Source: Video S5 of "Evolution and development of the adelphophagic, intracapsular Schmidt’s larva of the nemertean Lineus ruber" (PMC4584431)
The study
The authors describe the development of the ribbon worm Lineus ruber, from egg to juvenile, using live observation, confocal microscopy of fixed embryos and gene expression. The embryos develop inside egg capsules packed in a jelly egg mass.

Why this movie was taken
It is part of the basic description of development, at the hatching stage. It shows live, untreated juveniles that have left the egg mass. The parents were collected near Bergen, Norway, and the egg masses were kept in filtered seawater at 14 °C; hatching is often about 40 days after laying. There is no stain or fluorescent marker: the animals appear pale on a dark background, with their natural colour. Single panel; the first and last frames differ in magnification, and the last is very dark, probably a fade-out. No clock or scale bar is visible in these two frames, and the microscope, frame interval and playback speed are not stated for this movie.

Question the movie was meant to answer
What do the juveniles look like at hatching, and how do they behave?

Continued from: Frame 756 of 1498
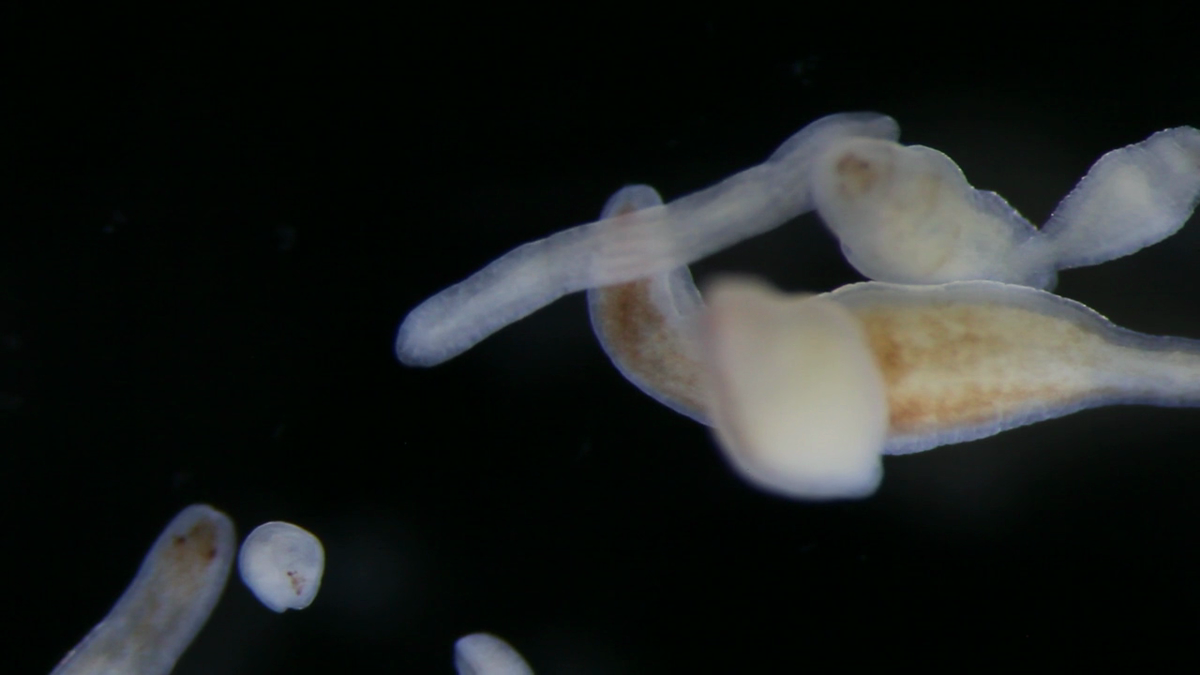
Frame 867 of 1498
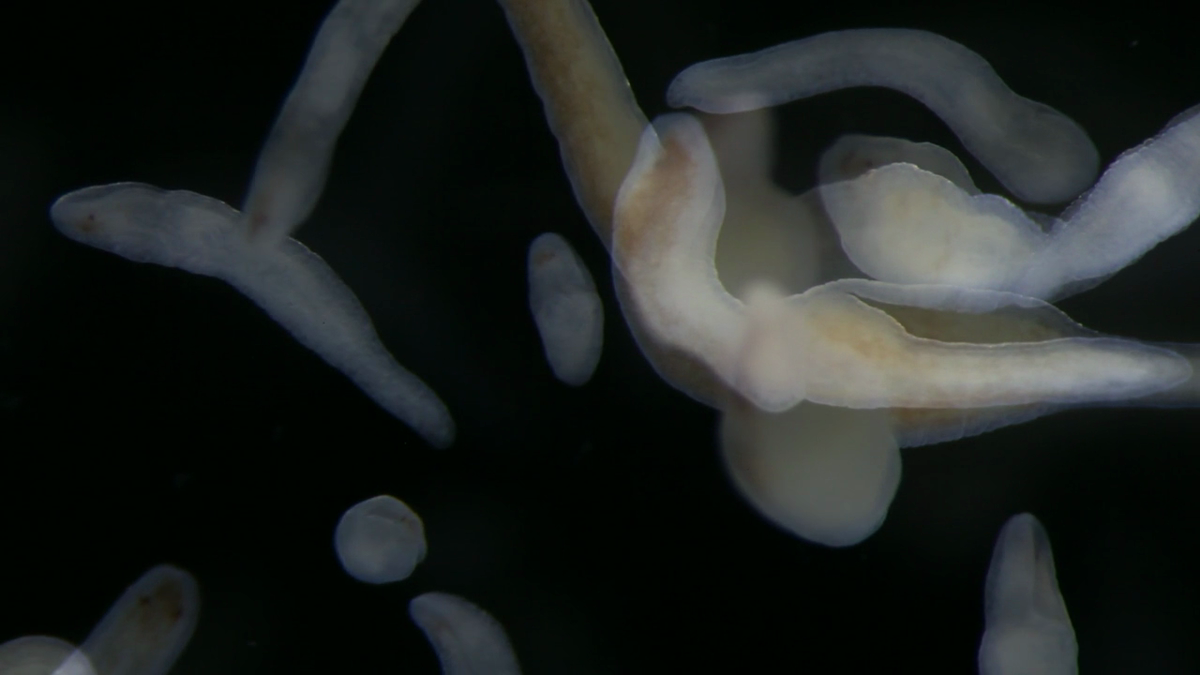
The juveniles keep gliding and bending freely, and one shows that slow ciliary travel can give way to fast muscular withdrawal. The eyespotted worm that had been backing away stops, creeps slightly forward, then suddenly pulls its head back by about a head length in roughly ten frames. That speed favours longitudinal muscle contraction over reversed cilia; no touch is visible, so the trigger is unknown.

The slender worm steers in an arc around the scalloped sibling, which stays put, and its tail slides off the large worm's head. That head extends and partly straightens beneath it, so touch there did not provoke withdrawal. Its pigment lies along the outer side of the bend with pale tissue inside, again fitting dorsal pigment on a rolled body.

The disc-shaped juvenile travels about one diameter while its spots move to the rim, so it glides and turns even when rounded. A small worm extends toward it, then bends and draws back slightly. A third clip is fading in, so overlaps with it are not contacts; the scalloped juvenile and a large brown trunk lie in similar places in it, so it may show the same animals after a time gap.

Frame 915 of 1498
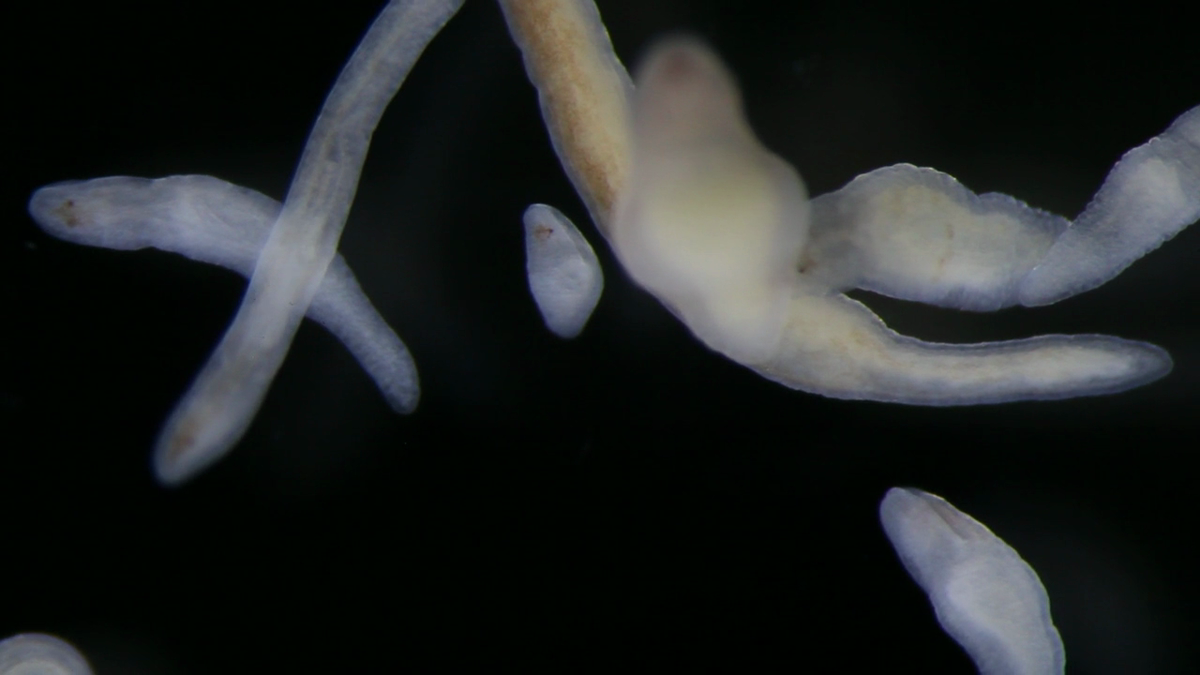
The juveniles are again gliding and steering, and here too contact brings no withdrawal. The cross-fade has cleared, and the large brown worm, the broad juvenile on it, the scalloped worm and its neighbour lie much as in the preceding clip, so these are probably the same animals after a gap of unknown length. One worm slides headfirst right over a sibling's trunk without pausing, fast at first and then more slowly, its flanks smooth, which fits ciliary thrust. The crossed worm does not recoil but creeps forward, eyespotted head leading and tail following, so retreat is not a fixed response to touch.

A lone juvenile swings its head to one side by more than a body width as its trunk bends behind. A long groove on the head stays visible through the turn, probably a lateral cephalic slit. In *L. ruber* juveniles the ciliated canal of the sensory cerebral organ opens in the back of this slit [PMC8400761].

The small oval juvenile shortens and bulges at midbody while its spotted end shifts forward, probably by longitudinal contraction. The broad, out-of-focus juvenile extends and swings its raised head slightly. Beside it, dark spots, probably eyespots, show at the head end of the scalloped worm.

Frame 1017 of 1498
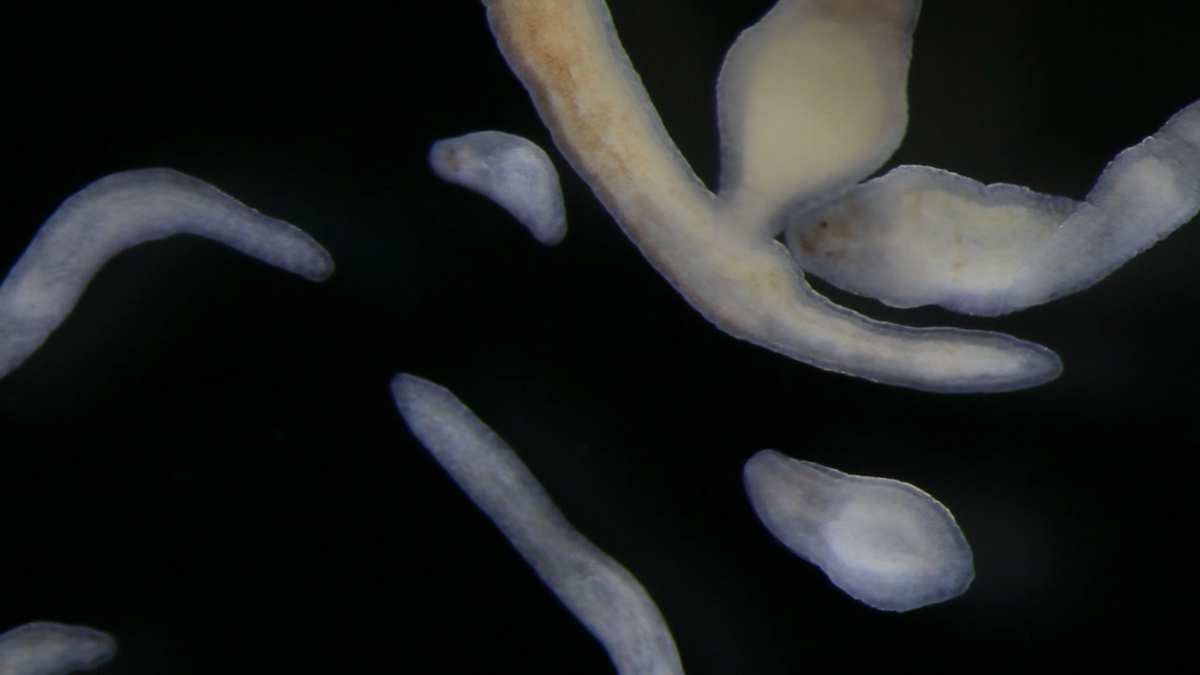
The juveniles separate mainly by gliding headfirst and steering in different directions. The slender worm swings its blurred, probably raised head through a wide arc, quickly compared with its steady glide, and its trunk follows until its tail slides off the crossed sibling. That sibling keeps gliding the opposite way; their tails briefly meet end to end, then part, with no recoil in either.

The pear-shaped juvenile moves away from the large worm, drawing out a narrow tail stalk that still reaches that worm's flank while its opaque trunk forms a bulb. Circular muscle probably narrows the tail, and mucus may hold it. Its departure uncovers the scalloped worm's head, with several dark spots, probably eyespots.

The lone juvenile creeps headfirst while its trunk becomes shorter and rounder around an opaque core, probably gut, consistent with longitudinal contraction. The small oval juvenile bends into a crescent and turns its spotted end aside, so its stubbiness is also partly posture. The large worm's tail is drawn steadily forward, by gliding, shortening or both.

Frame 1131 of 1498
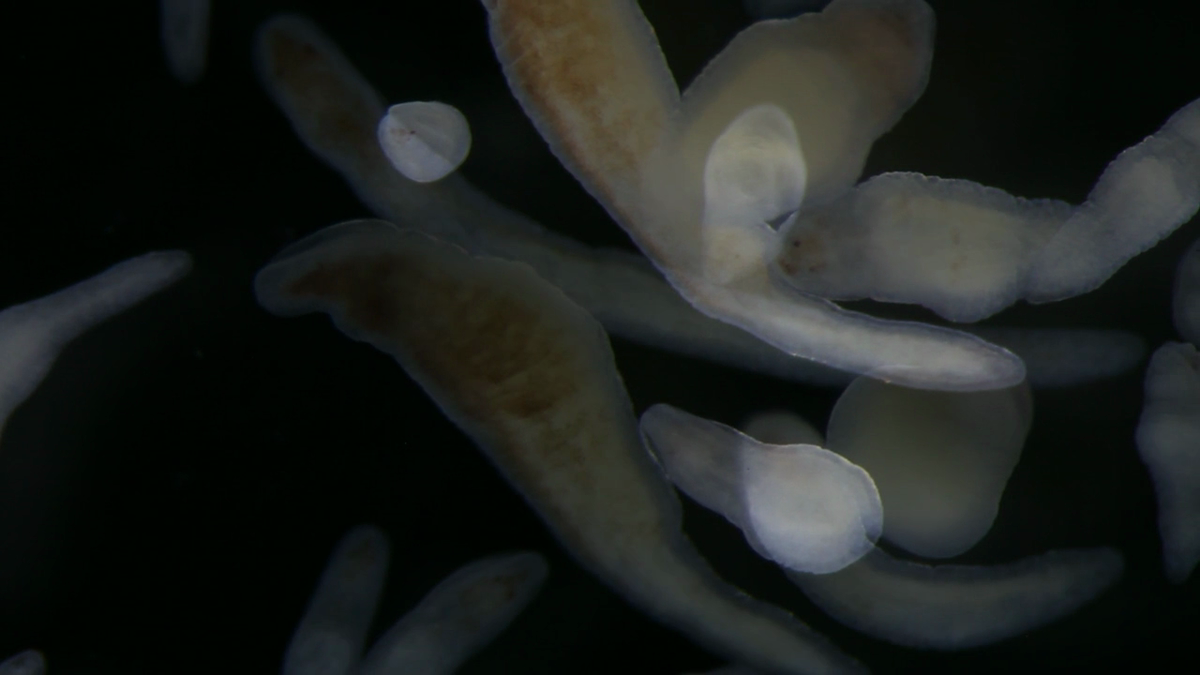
The juveniles disperse by gliding while others shorten without leaving. The two worms whose tails had met trail off headfirst in opposite directions, one clearly faster, and their tails follow smoothly, which fits ciliary thrust.

The pear-shaped juvenile's departure proves temporary: its bulb settles back against the large worm, the narrow tail stalk is absorbed into a broad trunk, and its pigmented head is drawn into view. Longitudinal muscle probably shortens the body toward a tail held by mucus, though backing could contribute. The large worm's trunk thickens while its tail creeps forward only slightly, so shortening probably contributes there too.

The small crescent-shaped juvenile straightens, then loses its pointed tail and becomes a disc. Its spots stay near the leading rim as the tail shrinks, favouring contraction, then shift inward, suggesting a final tip end-on. The lone juvenile creeps on, with a narrow head and a bulbous, opaque trunk. A fourth group is fading in, so overlaps with it are not contacts.

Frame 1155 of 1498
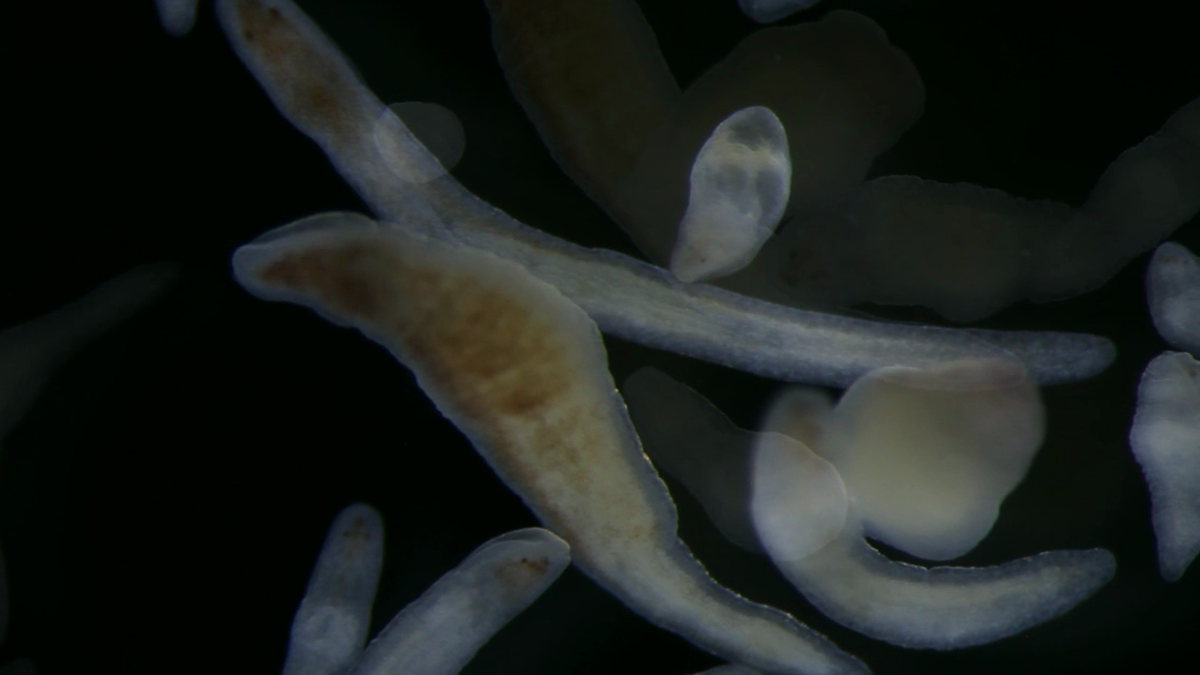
Several juveniles of this fourth clip glide headfirst at moderate speed while the previous clip still shows faintly through, so the bright disc and the pale trunk lying over them are not contacts. The long slender worm's tail moves forward by a little under half a body width without obvious shortening, again fitting ciliary thrust. The large pigmented worm beside it carries its head forward by about the same distance, its flanks slightly scalloped, so local muscle tone probably adds to its gliding.

Two smaller worms advance in roughly the same direction. One brings its eyespotted head up to the large worm's flank, with no clear recoil in either yet. A curved worm keeps its blurred, probably raised head beside the broad juvenile and barely travels. The small oval juvenile also tilts only slightly, with a reddish speck, perhaps an eyespot, near its pointed end. That end is dense and pale, but the blunt half is translucent and crossed by pale strands, so internal tissue can be seen through its wall. This suggests that it carries little opaque yolk there.

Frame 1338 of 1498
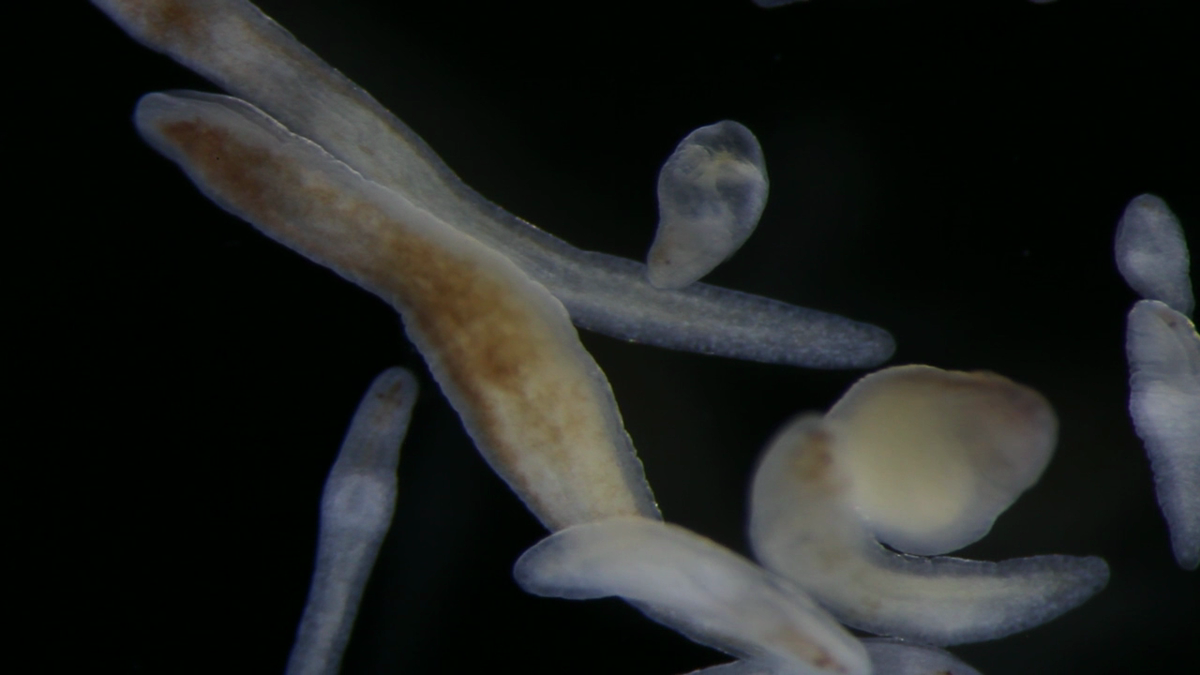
The juveniles keep gliding past one another, and contact again causes no evident recoil. The eyespotted worm crosses the large worm's rear trunk, then turns tailward along it with its own trunk following. The large worm neither jerks nor withdraws. Its head swings alongside the slender sibling and pushes ahead much farther than its pigmented midbody moves, leaving the front half longer and narrower. That fits circular muscle extending the body, probably with added ciliary thrust.

The slender worm's tail slides forward steadily, then nearly stops, so its travel is not continuous. A smaller worm advances headfirst with a narrowed neck in front of its opaque trunk.

The small oval juvenile first shortens, drawing its reddish-spotted end away from the slender worm, then stretches that end back until it touches the passing tail, becoming pear-shaped. Longitudinal and then circular muscle probably alternate, shifting fluid into the blunt end. Inside that translucent end, a pale looped cord changes position as the body works; it could be folded gut or a coiled proboscis. The curved worm stays beside the broad juvenile.

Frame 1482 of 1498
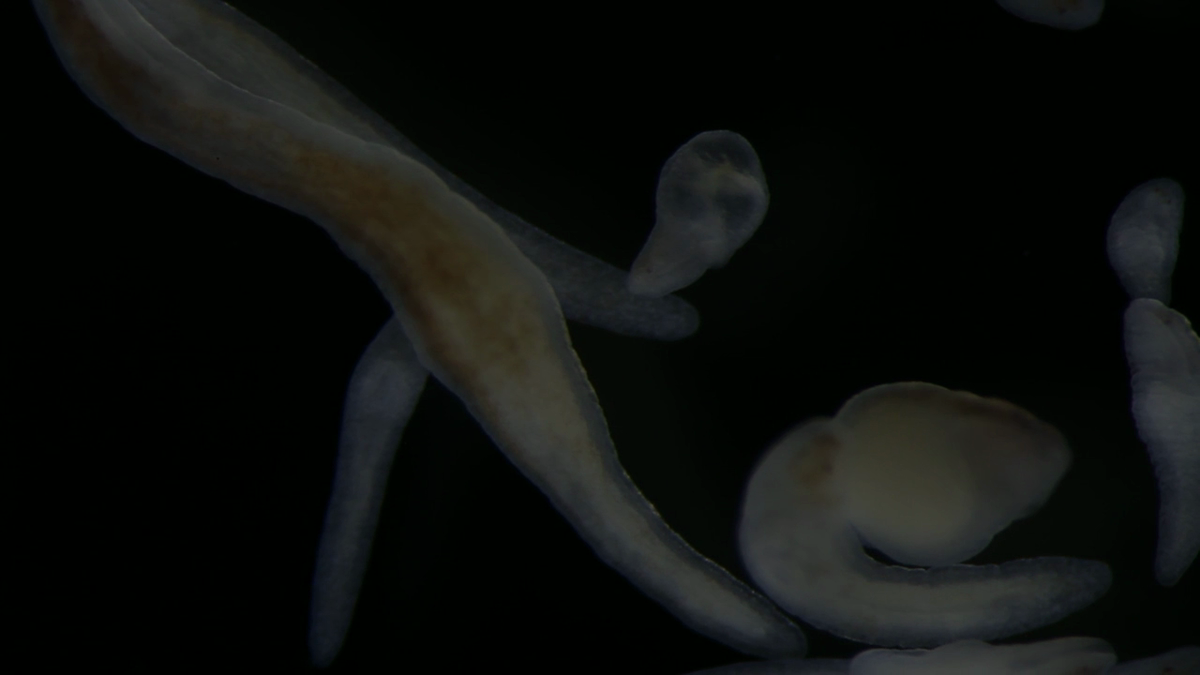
The juveniles end the movie still gliding headfirst, and contact still brings no recoil. The large pigmented worm advances along its slender sibling while its rear trunk narrows into a long, smooth taper. Its head again gains more ground than its midbody, so circular muscle probably keeps stretching the body under ciliary thrust. The eyespotted worm's tail slips off that trunk, uncovering the tail beneath, while the narrow-necked worm pushes its head under the flank and keeps advancing; the large worm does not jerk at either contact.

The slender worm's tail, nearly stopped before, picks up speed again, so its glide is stop-and-go. The pear-shaped juvenile keeps its spotted, now more drawn-out end over that tail but shifts only slightly as the tail slides past, so it is scarcely dragged. Its bulge stays translucent around pale yellowish strands, with the looped cord seen before now less distinct. The curved and broad juveniles barely travel. The final dimming is a fade-out, not a loss of pigment.

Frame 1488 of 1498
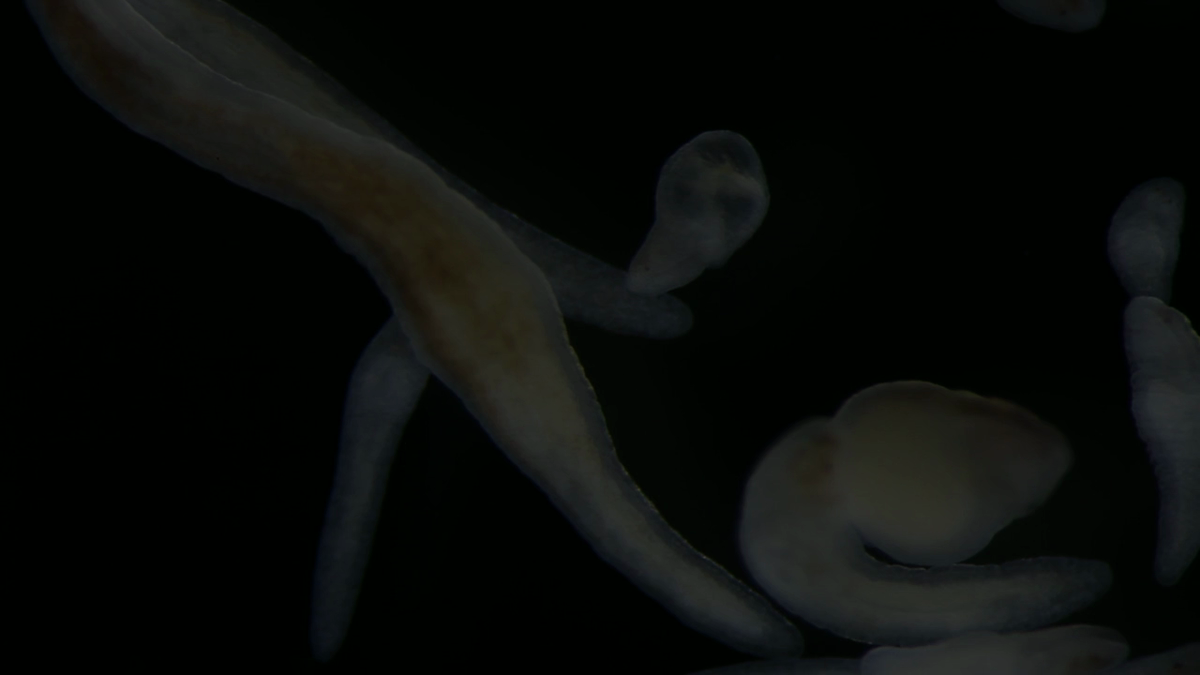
The juveniles change little over these few frames, but several keep gliding slowly headfirst, so the locomotion continues right up to the end. The slender worm, the large pigmented worm above it and the narrow-necked worm passing beneath each draw their tail tip forward by only a small fraction of a body width. Their outlines hold steady, which fits ciliary thrust with little new muscle shortening over this interval.

A worm beyond the curved juvenile slides slightly farther, with reddish pigment near its leading end, so it too probably travels headfirst. The pear-shaped juvenile keeps its spotted tip on the slender worm's tail and neither recoils nor is visibly dragged along. The curved and broad juveniles stay in place, so the hatchlings still differ in activity as the picture fades out.

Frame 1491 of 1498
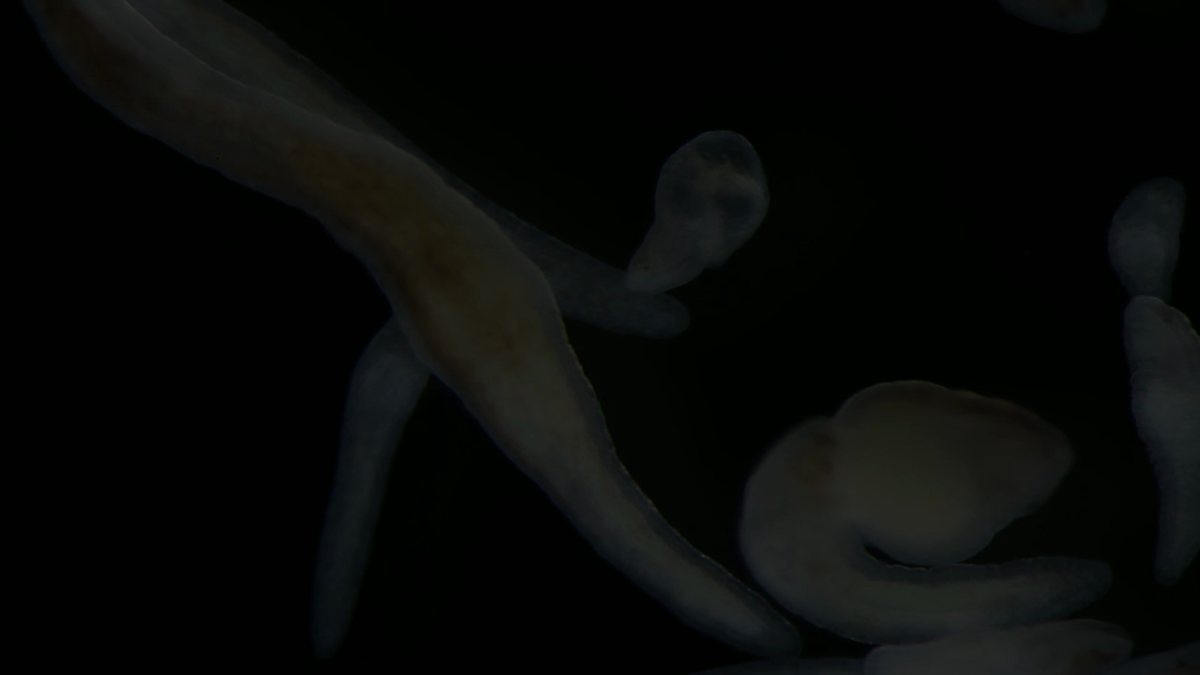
The juveniles glide on at an unchanged pace through these three frames. The tails of the slender worm and the narrow-necked worm each draw forward by only about three pixels, roughly one pixel per frame and the same rate as just before. The worm beyond the curved juvenile advances slightly farther, reddish pigment leading. So slow and even a rate fits ciliary thrust. The interval also rules out a sudden muscular withdrawal like the head jerk seen earlier: the pear-shaped juvenile keeps its spotted tip on the slender worm's tail, and the narrow-necked worm stays under the large worm's flank, with no recoil in any of them.

The held postures still say something about the body plan. The broad juvenile carries its brown pigment along one edge beside a cream mass, probably gut, and the large worm's brown lies mainly along one side of its trunk, both consistent with dorsal body-wall pigment on partly rolled bodies. The deepening darkness is the fade-out, not a change in the animals.

